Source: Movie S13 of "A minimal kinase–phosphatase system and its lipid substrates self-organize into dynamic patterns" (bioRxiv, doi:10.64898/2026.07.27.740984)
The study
The authors put two purified Legionella enzymes, the phosphatidylinositol (PI) 3-kinase MavQ and the PI 3-phosphatase SidP, on an artificial supported lipid bilayer on glass, and film how the proteins and their lipids PI and PI 3-phosphate (PI3P) are distributed. There are no cells.

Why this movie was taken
It follows kinase and substrate lipids together in a membrane with 5% total PI (95% DOPC, 4.9% PI, 0.1% TopFluor TMR PI). Proteins: 20 nM MavQ (25% mEGFP-tagged), 2 µM SidP (unlabelled, not seen) and 20 nM PI3P probe. ATP was added just before imaging. Three panels show the same field by confocal microscopy: left, MavQ (orange); middle, TMR PI (blue), a tail-labelled PI that can still be phosphorylated, so it reports PI plus PI3P; right, mTagBFP2-2xFYVE Hrs (purple), which binds PI3P. The printed clock runs from 0 to 180 min over 91 frames, about 2 min apart. Scale bar 50 µm.

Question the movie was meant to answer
How are MavQ, the combined PI and PI3P pool, and PI3P distributed on the membrane over time, and how do the three distributions relate to each other?

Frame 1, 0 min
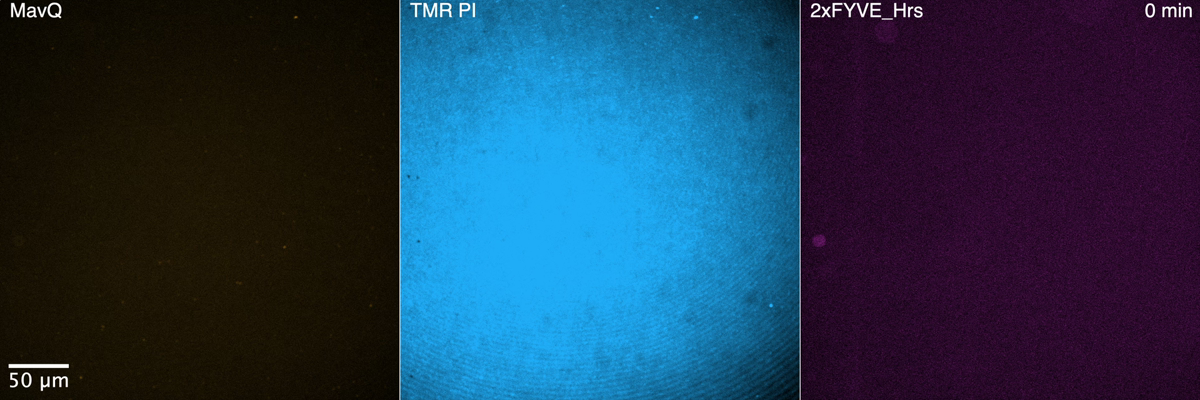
The system is a minimal lipid-signalling circuit on a fluid bilayer. MavQ uses ATP to phosphorylate PI at the 3-position of its inositol ring, and SidP, unlabelled and in 100-fold excess, removes that phosphate. Both enzymes exchange between solution and membrane, while PI and PI3P diffuse within the bilayer. Earlier work on this pair indicates that MavQ binds membrane carrying its own product, a positive feedback that SidP opposes, and that together they can self-organize into patterns. The experiment asks whether the lipids are patterned too. Because TMR PI stays labelled when phosphorylated, interconversion alone should not change its signal, so any local change would suggest that inositol lipid is being gathered, excluded or lost, unless the dye's brightness is affected. The FYVE probe reports accessible PI3P.

At 0 min the circuit has barely started. MavQ is near background apart from scattered dim specks, perhaps small clusters or aggregates, so little kinase has been recruited. The FYVE probe is equally low and featureless, giving no sign of PI3P accumulation. TMR PI already covers the bilayer without domains; its broad central brightness probably reflects uneven illumination, and saturation there could hide weak differences. Substrate is therefore abundant and unpatterned, with detectable product still absent.

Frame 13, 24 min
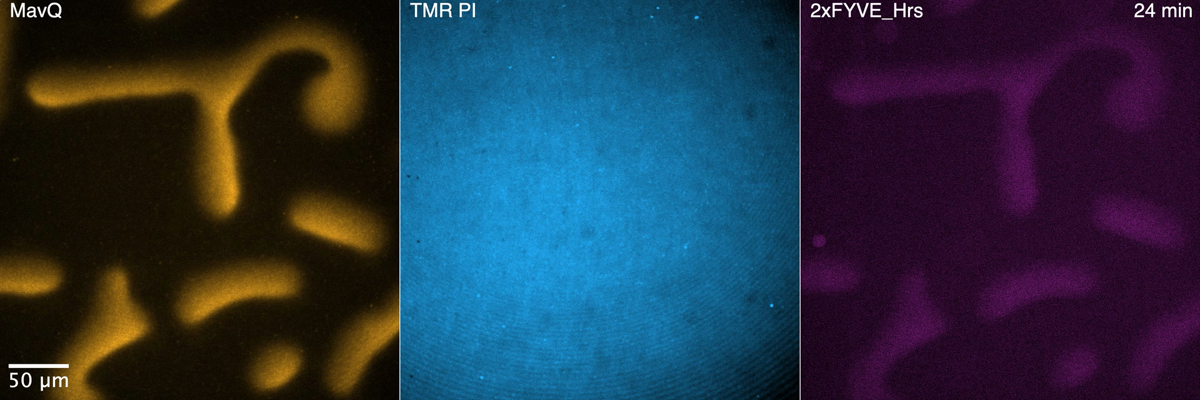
The circuit has broken symmetry: MavQ concentrates into separate domains while the membrane between them darkens, as expected if PI3P-driven recruitment is self-reinforcing and SidP, or competition for limited kinase, suppresses the gaps. A faint, broad rise at 4 min resolves into blurred patches and a first band by 6 min, then brighter, narrower bands by 12 min. FYVE shows the same shapes, so PI3P accumulates where its kinase does.

The bands travel, the long one at roughly 5 µm/min, with a diffuse front and a sharp rear. MavQ probably builds up gradually ahead while SidP-assisted collapse is abrupt behind, although SidP is unseen. Between 12 and 16 min this band joins a neighbouring crescent into a branched domain, so the two do not annihilate on meeting.

TMR PI looks uniform by eye, but once its fixed illumination gradient is divided out it is weakly depleted under MavQ: about 1% by 10 min and 2% by 24 min. PI3P therefore rises where the combined pool is slightly lower, so it is made locally instead of being gathered there; crowding by bound protein may push lipid aside. The dye's overall dimming is mostly over by 10 min and then levels off, so steady bleaching does not explain it.

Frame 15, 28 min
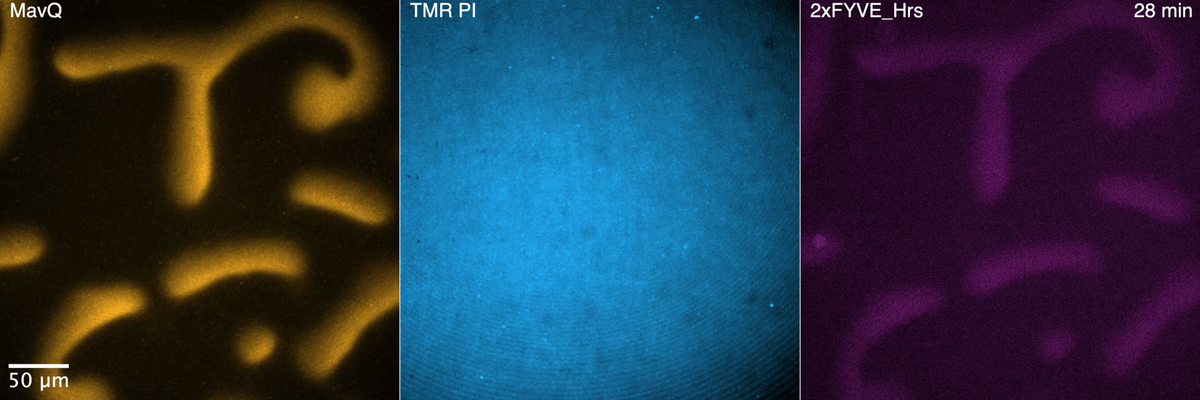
The MavQ–PI3P domains now behave like propagating waves, each edge repeatedly recruiting kinase ahead and losing it behind. The stem of the branched domain sweeps sideways at about 5–6 µm/min with its diffuse face leading and sharp face trailing, supporting the earlier front–rear reading. Its two free ends act differently: one arm shortens as it advances, while the hooked end curls inward, as broken wave ends do in other excitable systems. A rotating spiral may be starting, but no full turn is visible.

Elsewhere, the angular domain loses its projection and becomes a smooth crescent, and the isolated round patch shrinks. Small or strongly curved domains probably lose PI3P to surrounding SidP-dominated membrane faster than MavQ can replace it, though competition for limited MavQ could contribute.

FYVE follows these shapes but runs slightly ahead: averaged over many wave edges, its fronts and rears lie about 2–3 µm further along than MavQ's, or roughly half a minute. PI3P may therefore rise and fall just before MavQ density, although one-after-another channel capture could give the same shift. TMR PI stays about 2% dimmer along the moving domains, so they look like travelling PI-to-PI3P conversion with slight exclusion of the total pool.

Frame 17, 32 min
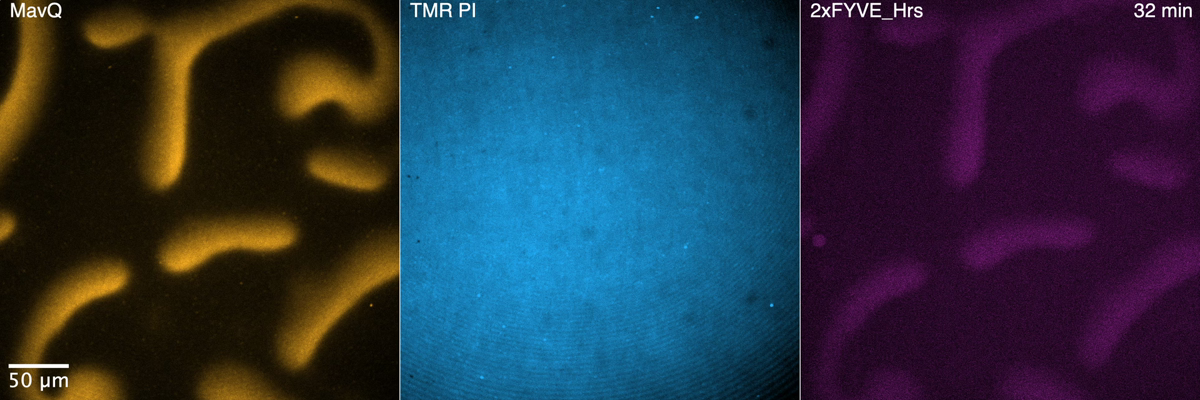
The SidP-opposed waves keep travelling, but their ends now decide which survive. The isolated round patch, still clear though smaller at 30 min, is gone from both MavQ and FYVE by 32 min, so kinase and accessible PI3P are lost together within the 2 min sampling. This fits the idea that a small domain falls below the size at which self-recruitment can match dephosphorylation and diffusive loss; competition for MavQ remains possible.

Larger waves retain their polarity: the branched domain's stem advances at about 5 µm/min with its sharp rear behind. Its shortening arm now joins the stem only through a dim neck, so the earlier merger may be coming apart. The hooked end does not simply coil tighter; it broadens into two lobes around a sharp notch and advances toward membrane vacated by its own arc, still without completing a turn. New MavQ signal also enters or forms at the lower margin.

TMR PI remains about 2% depleted under the surviving waves. The dip is deepest toward the MavQ-dense rear and ends abruptly where MavQ leaves, so displaced lipid returns as fast as the kinase clears.

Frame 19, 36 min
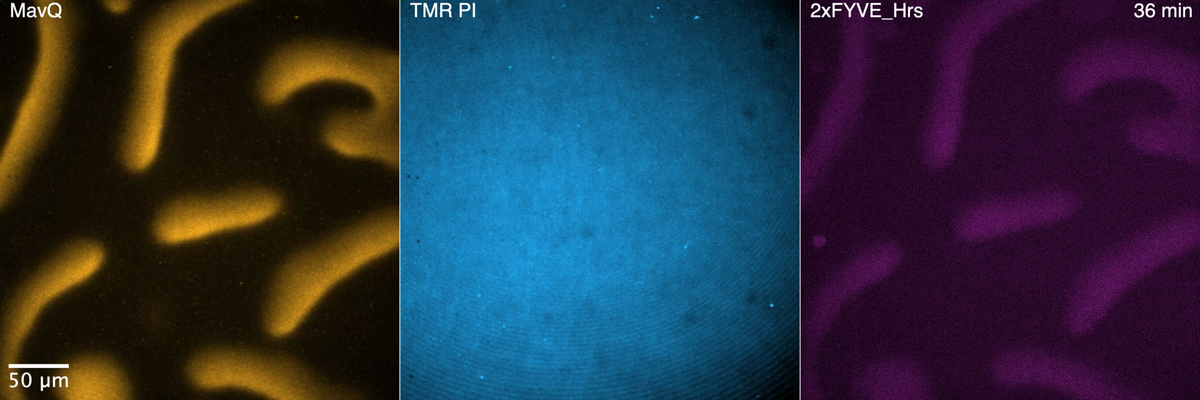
The MavQ–PI3P waves are changing their connections as they travel: one link breaks and another forms. The dim neck in the branched domain parts by 34 min, reversing the earlier merger. SidP and lipid diffusion probably outpace MavQ's self-recruitment in such a thin bridge. The freed arm rounds into a patch that is nearly gone by 36 min, though it is also reaching the edge of the field, so death and departure cannot be separated.

The hook's arc loses its visible link to the stem, while its right side joins the domain moving up behind it, enclosing a dark, MavQ-poor pocket. This C-shape therefore comes from fusion, not a completed spiral turn, and the joining may continue out of view.

The stem and the central band still move at about 5 µm/min, diffuse face first, and the band straightens. FYVE matches each rearrangement, and TMR PI keeps its weak inverse pattern, about 2% lower under MavQ, so PI3P is rewired without gathering of the total pool.

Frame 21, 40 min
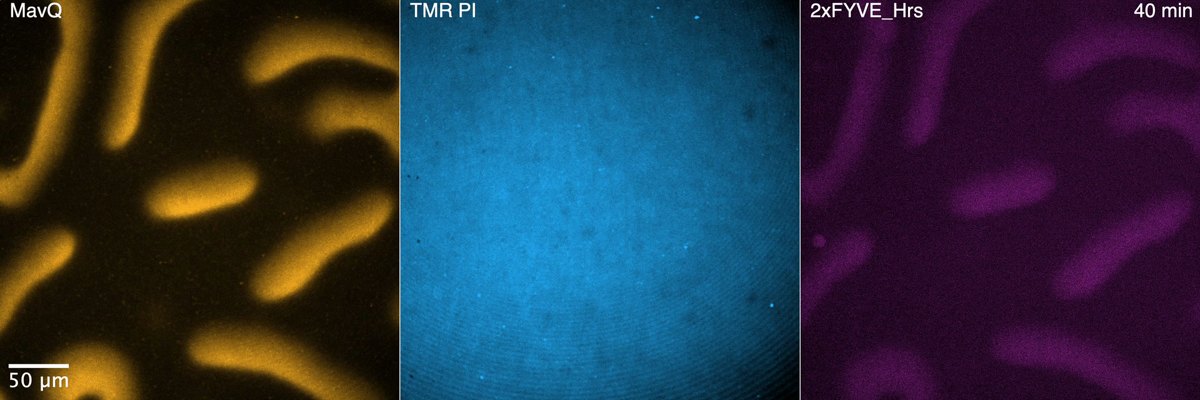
The MavQ–PI3P waves keep travelling, but their free ends mostly lose ground. The central band advances about 20 µm in 4 min and shortens by roughly 15 µm, mainly from one end. The stem's tip also retreats, and the wave below the C-shape now has a second free end in view. At an end, PI3P is exposed to SidP-dominated membrane on several sides, so MavQ's self-recruitment probably falls short there while still driving the broad front. The small bottom domain becomes an arch as kinase clears behind it.

The C-shape's link thins at 38 min. By 40 min its MavQ-poor pocket reaches the field edge, so the link has broken or moved out of view. The stem and its left-hand neighbour now approach diffuse face to diffuse face, their gap roughly halving, but have not met.

FYVE matches these changes; its one stationary MavQ-free spot is probably adherent probe. TMR PI stays weakly excluded, about 2% lower beneath MavQ than between the waves.

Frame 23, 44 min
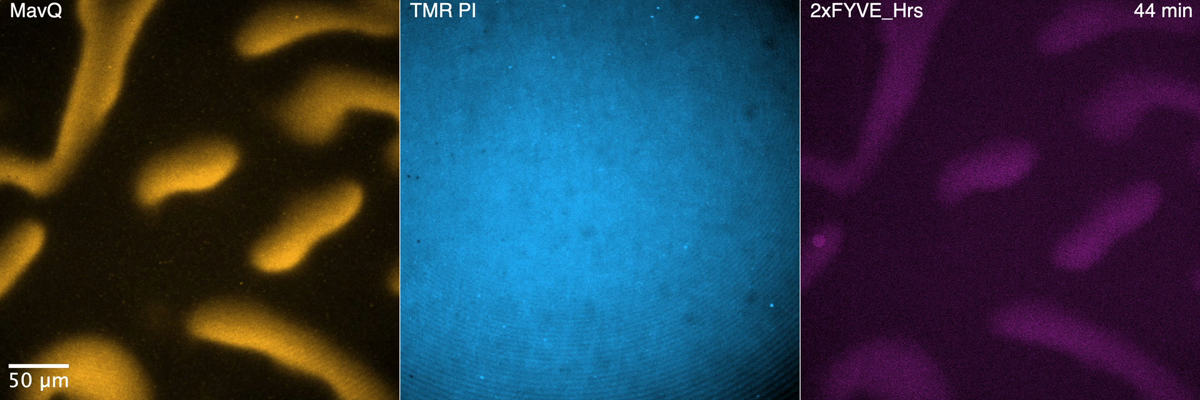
Two opposing MavQ–PI3P waves have met front to front and fused. The stem and its left-hand neighbour narrow their gap at 42 min and form one broad domain by 44 min, with a dimmer middle and sharp edges on both outer sides. Those edges are the two former rears. The shared fronts have no SidP-dominated membrane left to convert between them, so the domain may now shrink from both sides unless MavQ keeps sustaining it. So far they have not annihilated, but slower mutual extinction remains possible.

Free ends are no longer mainly retreating. The central band still travels at about 4–5 µm/min, but its left end trails back and bends the rear into a notch, while the C-shape's free end broadens and curls. Kinase at these tips probably spreads into recovered membrane behind the wave, an early step toward spiralling. The band below the C-shape keeps shortening. The bottom arch widens and its hollow is lost from view, by filling or by leaving the field.

FYVE shows the same fusion and bending. TMR PI, with its illumination gradient removed, darkens faintly along the fused domain too, so the pool is thinned under dense MavQ at the collision, by less than 2% on average.

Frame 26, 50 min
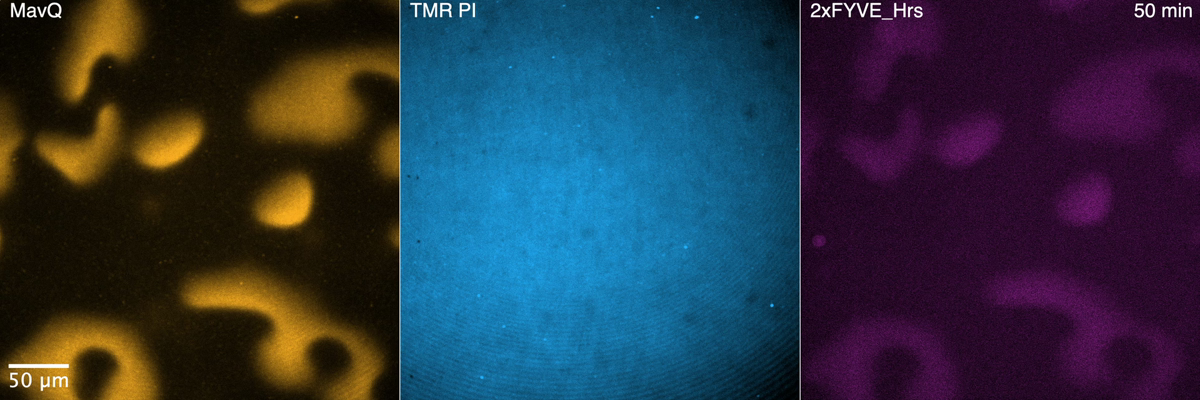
The fused MavQ–PI3P domain is eroded from its two former rears, as predicted. It narrows at 46 min, both sharp sides bite inward at 48 min, and by 50 min it has split into separate pieces. With its fronts spent, SidP and diffusion probably remove PI3P faster than MavQ restores it at the thinnest points. Fusion therefore ends in fragmentation, not complete mutual extinction, and the new hooked ends may seed fresh waves.

Rears elsewhere lose uniformity. In the lower-right wave, one segment lags and fills out as a lobe while its neighbours clear, nearly enclosing a MavQ-poor pocket. A hole opens in the bottom domain, probably as its older core collapses. The C-shape's free end swells into a broad, curling patch. The two isolated bands still travel at about 5 µm/min but shorten, one by roughly half.

FYVE matches each change; its bright spot stays as a MavQ wave leaves, supporting adherent probe. TMR PI still dips by about 2% under MavQ, so the lipid exclusion follows the domains as they are rearranged.

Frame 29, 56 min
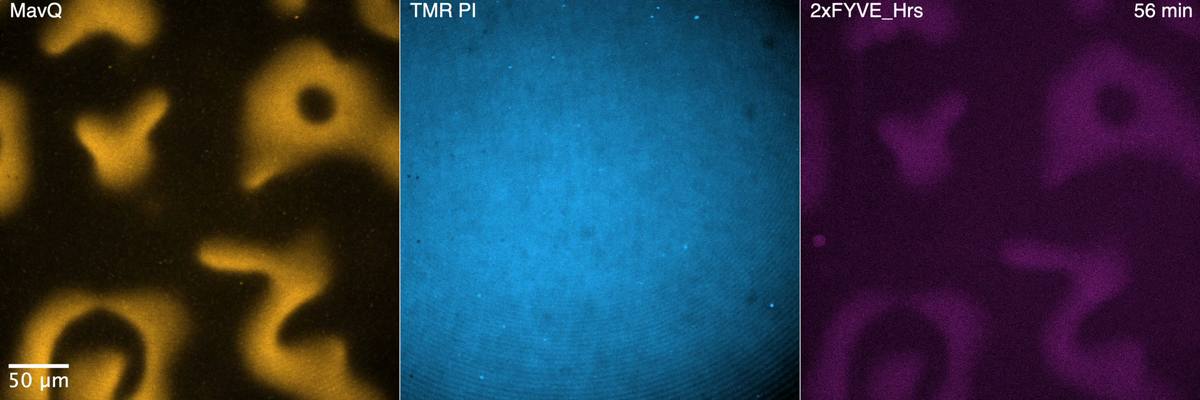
The MavQ–PI3P waves now show how fusion redirects or rescues a domain. The V-shaped fragment and the isolated oval meet front to front by 52 min. The joint domain then draws in from its two former rears at about 5 µm/min each, shortening from roughly 118 to 76 µm by 56 min. It loses only about a tenth of its area, however, because MavQ widens it at right angles, so this collision remnant is being reshaped where the earlier one fragmented. The lone central band shrinks steadily until 54 min and seems headed for extinction, but the upper-right domain's spreading front reaches it, and by 56 min it survives as that domain's pointed tip. PI3P arriving from a neighbour probably restores MavQ recruitment there.

MavQ-poor pockets diverge. The lower-right one breaks open, leaving a winding wave. The upper-right notch closes, and a round hole is left, or newly opens, by 54 min and then widens, probably as SidP clears PI3P from its rim. In the bottom domain, MavQ re-enters the hollow while the crown thins, suggesting membrane can be re-excited soon after clearing.

FYVE follows all this; TMR PI stays 1–2% lower under MavQ.

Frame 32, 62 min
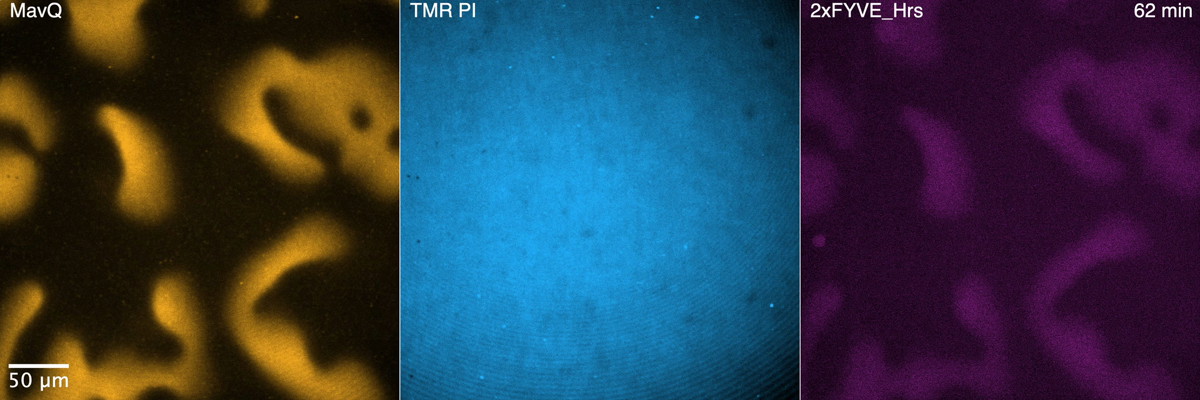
The MavQ–PI3P system now renews travelling waves from its collision remnants. The V-shaped domain, left with two rears by fusion, does not keep contracting: MavQ spreads diffusely from its lower right side by 58 min, and by 62 min it is a crescent with one sharp rear, moving at about 5 µm/min. Membrane there has probably recovered enough to be re-excited, so loss of fronts at collision is reversible.

Broad domains open from within, perhaps through delayed inhibition or local MavQ depletion that lets SidP prevail. The upper-right hole elongates and apparently breaks through by 62 min, leaving a hooked band while another hole appears nearby; the left-edge hole also splits its domain. The bottom crown parts by 58 min, and its free arms retreat.

The lower-right wave sheds an arm tip, a roughly 20 µm spot at 60 min that vanishes by 62 min, strengthening the minimum-size idea. The "rescued" central band fares little better, its tip being absorbed. FYVE follows these changes; TMR PI keeps its inverse pattern, now only about 1% lower under MavQ.

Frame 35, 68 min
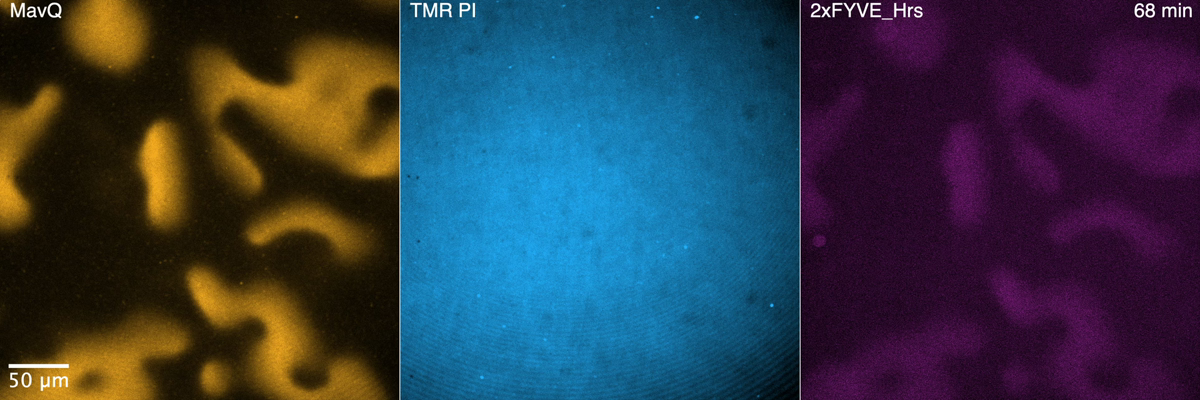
The MavQ–PI3P waves are exchanging partners: where fronts meet, domains join, while older attachments break behind them. The bottom domain's right arm meets the bend of the lower-right wave front to front at 64 min. By 66 min it has fused with that wave's lower half, its link to the bottom domain is lost, and the upper half leaves as a separate crescent. MavQ probably bridges the shared front while SidP cuts through the sharp rear at the bend.

Elsewhere, the upper-right hook thins at its base and is nearly detached by 68 min, whereas the split left-edge domain rejoins by 66 min, so that split was temporary. The renewed V-shaped wave straightens and slows to about 3 µm/min as the detaching hook approaches, perhaps because recovery ahead is incomplete or MavQ is limiting. The top domain rounds up and persists at roughly 60 µm, unlike the smaller spots that vanished.

FYVE follows this rewiring; TMR PI stays about 1% lower under MavQ, a weak depletion far smaller than the MavQ and PI3P contrast.

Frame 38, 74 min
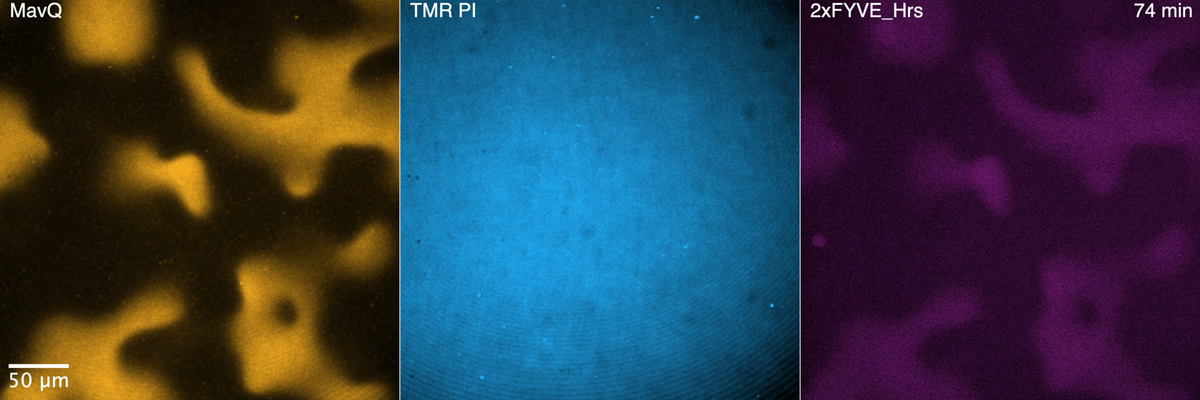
Front collisions again build new MavQ–PI3P domains, and one now turns a wave around. The hook fragment detaches and shrinks by 70 min while closing on the diffuse face of the renewed V-shaped wave, and by 72 min they are one domain. MavQ already bulges leftward from the wave's old rear at 70 min, before the two have fully fused. By 74 min the right side is sharp and receding, while MavQ spreads diffusely leftward over membrane the wave cleared earlier. Recovery of that cleared membrane probably starts the reversal, and loss of the opposing front at fusion completes it.

The crescent thins and breaks in two by 72 min. Its left piece, about 40 µm long, meets the upper-right domain's front and survives to 74 min as a pointed projection; the right piece persists alone. The lower-right wave absorbs the small round patch and encloses a pocket, leaving a hole that lasts until 74 min. The hole probably marks refractory or SidP-dominated membrane.

FYVE matches the reversal and fusions, whereas TMR PI shows only its weak dip, about 1% under MavQ.

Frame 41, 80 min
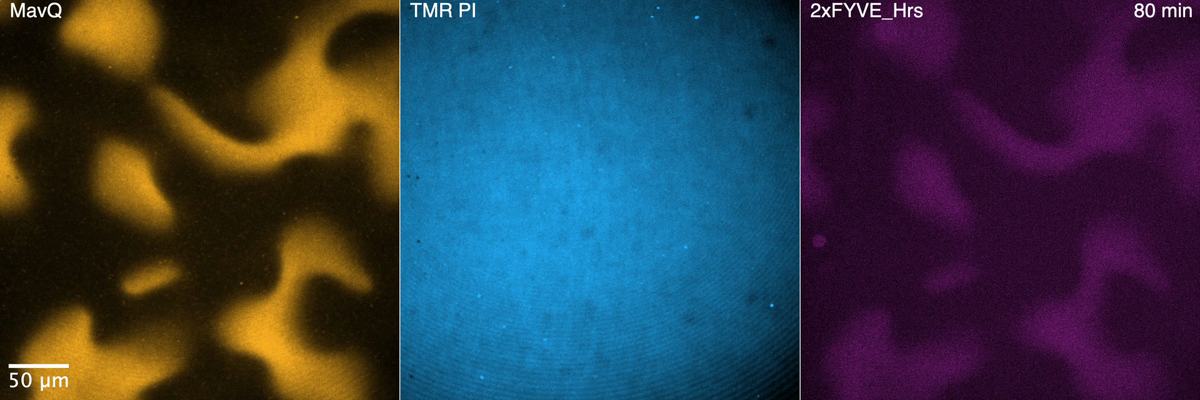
The MavQ–PI3P waves complete one reversal and again shed pieces at thin necks. The wave that was turning around draws in its bright right-hand remnant by 76–78 min, and by 80 min it is a compact domain with one sharp rear and a diffuse face spreading down and left. This is the second collision remnant to regain single polarity, so renewal looks like a general property of the circuit.

In the lower-right wave, MavQ spreads up and right to join the isolated patch by 76 min, while the hole opens outward and widens. It was thus an expanding cleared zone, probably SidP-dominated, with its rim acting as a rear. The bottom domain's arm thins at its base and detaches by 80 min as a rod about 50 µm long, its fate open. The upper-right arc advances at about 4 µm/min, absorbs its pointed projection and nears the top domain without clearly fusing.

FYVE follows each change, while TMR PI remains about 2% lower under MavQ than in cleared membrane.

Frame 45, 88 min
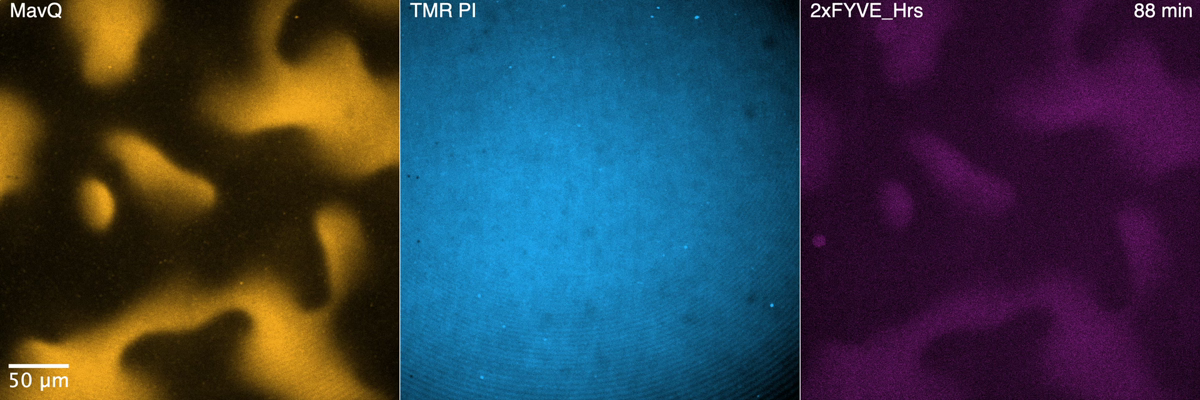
The MavQ–PI3P waves lose a narrow remnant, then exchange partners. The detached rod, 50 µm long but under 20 µm wide, collapses to a spot by 82 min and is gone by 84 min. Narrow width is probably what dooms it, because diffusion and SidP remove PI3P along its flanks faster than bound MavQ replaces it.

The upper-right arc breaks at its neck by 84 min while its advancing front joins the renewed domain, forming an inverted V. That junction thins at 86 min and parts by 88 min, so MavQ bridged the two only briefly. The renewed domain is left as an oval about 40 µm long, so regaining polarity does not secure survival.

The bottom domain and lower-right wave fuse by 84 min. Unlike earlier collision remnants, the bridge keeps one diffuse face, advancing upward, while MavQ clears from a widening hollow behind it. The lower-right wave's upper lobe thins at its base and is nearly severed.

FYVE follows these changes; TMR PI stays 1–2% depleted under MavQ.

